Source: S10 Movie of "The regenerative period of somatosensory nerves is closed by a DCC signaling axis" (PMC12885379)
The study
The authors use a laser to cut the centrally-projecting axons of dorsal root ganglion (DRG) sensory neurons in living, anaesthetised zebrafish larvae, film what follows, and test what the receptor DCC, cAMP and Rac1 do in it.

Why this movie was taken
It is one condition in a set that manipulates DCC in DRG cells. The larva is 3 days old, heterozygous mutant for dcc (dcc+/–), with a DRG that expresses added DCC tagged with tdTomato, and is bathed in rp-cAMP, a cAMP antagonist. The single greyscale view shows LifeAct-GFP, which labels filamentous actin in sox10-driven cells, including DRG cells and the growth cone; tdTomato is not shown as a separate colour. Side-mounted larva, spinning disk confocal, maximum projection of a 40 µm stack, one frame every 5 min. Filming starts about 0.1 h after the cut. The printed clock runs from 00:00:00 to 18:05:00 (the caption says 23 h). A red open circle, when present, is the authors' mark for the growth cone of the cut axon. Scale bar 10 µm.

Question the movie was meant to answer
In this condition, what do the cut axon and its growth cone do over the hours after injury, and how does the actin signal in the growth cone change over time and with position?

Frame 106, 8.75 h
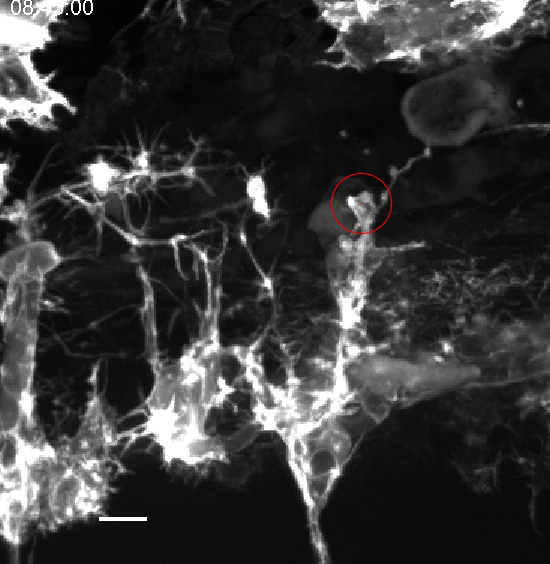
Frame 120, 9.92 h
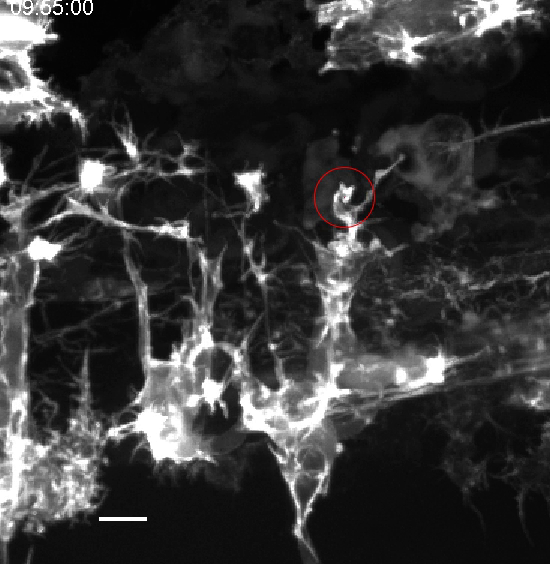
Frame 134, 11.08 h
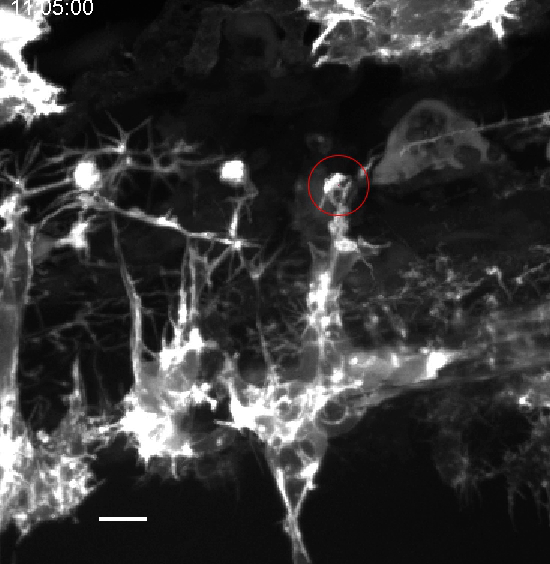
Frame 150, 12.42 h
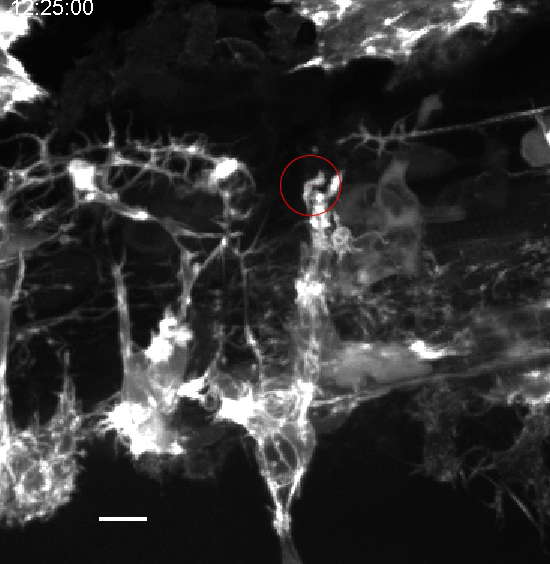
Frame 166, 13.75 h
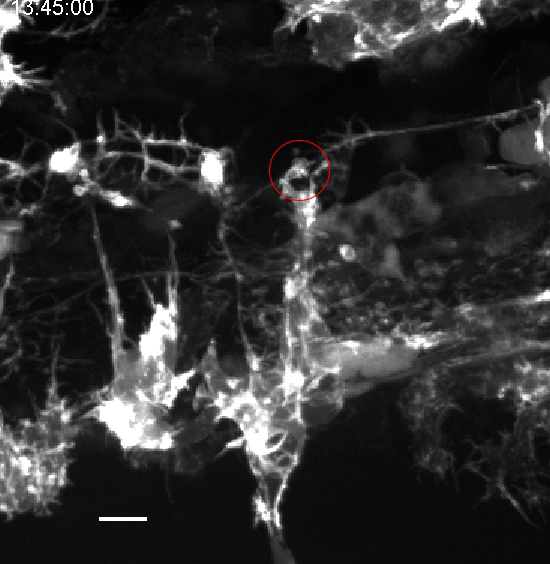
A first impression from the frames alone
Opposite process grows fast to the cut axon, then both stop where they meet. Seen: the incoming process extends steadily along one longitudinal line from 8.33 h and reaches the leader's end by about 11 h. The leader then shortens to a stub by 12.4 h. The incoming tip becomes a fan of fine branches that stays at the cone for about 7 h without clearly passing it. On the other flank, the neighbouring arbor approaches along the same level and still ends short of the cone at 18.08 h. Inference: this could be contact-dependent arrest or repulsion (a tiling-like rule), or attraction to a shared entry point. Central sensory axons of neighbouring ganglia normally share longitudinal tracts, so a mutual stop would be unexpected if these are such axons. A passive barrier or different depths could give the same picture.

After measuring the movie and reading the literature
An outside fibre becomes the cut nerve's "branch"
In one zebrafish larva a fibre from outside the picture grows to a cut sensory axon and lines up with its tip, so an arm that the published still labels as part of a branched axon did not start as its branch; the movie does not show that the two stop each other.

Limits first. This is one larva and one projection: contact, depth and the source of the incoming fibre cannot be tested, and the other arrowed bifurcations in the paper were not traced.

The first reader saw a fibre arrive along the body axis, meet the cut axon's slender leader, and then both stop, and suggested a contact rule like tiling. The arrival is real. A separate process stands at the right margin from about 7 h, pulls back, then grows inward unevenly. Measured from the trunk, to remove a 12 µm drift, its front closes from 28 to about 17 µm between 8.75 and 9.9 h. Shafts line up between about 10.1 and 11.1 h.

The mutual stop is not supported. The leader had gone from 36 to 17 µm while a gap was still visible, and it had extended and withdrawn hours earlier; such retraction is usual in this preparation. The newcomer does not arrest where they met: its tip opens into a fan, moves through the vacated space, reaches the cone by about 13.7 h and later overlies it. On the left, thin filaments also reach the cone. Against this reading, the main shaft does not clearly pass the cone, the leader does end as a stub, and hair-thin early contacts are possible. In S5 and S6 a longitudinal process fills the lesion gap, but above the cone, so these support tract regrowth more than they test a contact rule.

The simplest account is regrowth along the longitudinal tract. A bundle at this level is present before injury and missing just after it. A neighbouring sensory axon is the likeliest source, but glia carry the same label.

The point worth a second look is the still picture. Fig 6C marks both late arms as "bifurcated axons", yet the right arm began as a fibre growing toward the cone. In the related development paper, bifurcation counted as entry, with a rotated view as a check. The caution is narrow: the outcome scored here was staying at the entry zone, the authors concede that this does not prove re-entry, and the cut axon may have added its own branch later, since the arm thickens and doubles after 17 h.

Converting only the cut ganglion to another colour and reading the z-stack would decide it: if the right arm carried that colour before 10 h, this reading fails.

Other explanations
1. Mutual arrest or repulsion on contact. For: tips align, leader becomes a stub in the next 1-2 h, main shaft of the newcomer does not clearly pass the cone. Against: about half of the leader's length is lost before shafts meet; the newcomer moves into the vacated space and stays there. Thin early contacts are not excluded. About 10%.
2. Attraction to, or capture at, a shared entry point. For: the fan reaches the cone and stays. Against: S5 and S6 tracts pass in frames sampled every 6-10, though they do not touch the cone. About 20%, and it can coexist with the favoured account.
3. Glial or oligodendrocyte-lineage process. For: sox10-driven label, branched fan, such cells reported at this entry zone (PMC9207214, abstract only). Against: long, thin, straight shaft leaving the frame with a growth-cone-like end. About 15%.
4. The right arm is the cut axon's own outgoing branch. Against: before 10 h there are two tips with dark space between and the outer one moves inward. About 5% for the start of the arm. A later branch of the cut axon growing out along it is quite possible: the arm thickens and shows two strands at frames 207-218.
5. Two depths with no contact. Not testable; compatible with everything seen.
Rivals 1-3 are not exclusive, so the figures need not sum to 100.

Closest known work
PMC6996490 (opened, passages), nearest: same line, lesion and imaging; cut axons touch the entry zone and retract, and rescued axons form anterior and posterior projections. New here: one such arm traced in time and found to arrive from outside.
PMC6362287 (opened, passages): development; an axon counted as entered if it bifurcated after approaching the entry zone, verified by a rotated view. Differs: no injury, no incoming fibre in passages read.
PMC2805760 (opened, passages): trigeminal skin axons compete with neighbours for territory; sprouting by neighbours falls by 78 hpf. Nearest to the tiling idea, but peripheral.
PMC9207214 (abstract only): oligodendrocyte-lineage cells at the entry zone.

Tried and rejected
Contact as the trigger of leader retraction: not supported, 36 to 17 µm lost before shafts meet. Drift as the cause of the inward motion: rejected after referencing to the trunk. Splice or duplicate frames: none. Lasting exclusion on the left flank: rejected for thin filaments, not for the thick part. Repeat of the stop elsewhere: not seen, weak test. Not possible here: depth, colour of origin, ablation of the newcomer. Not done: tracing the other arrowed bifurcations, numeric tracking in S4-S6. The literature check was four searches and three other papers opened in part, so absence from print is provisional.

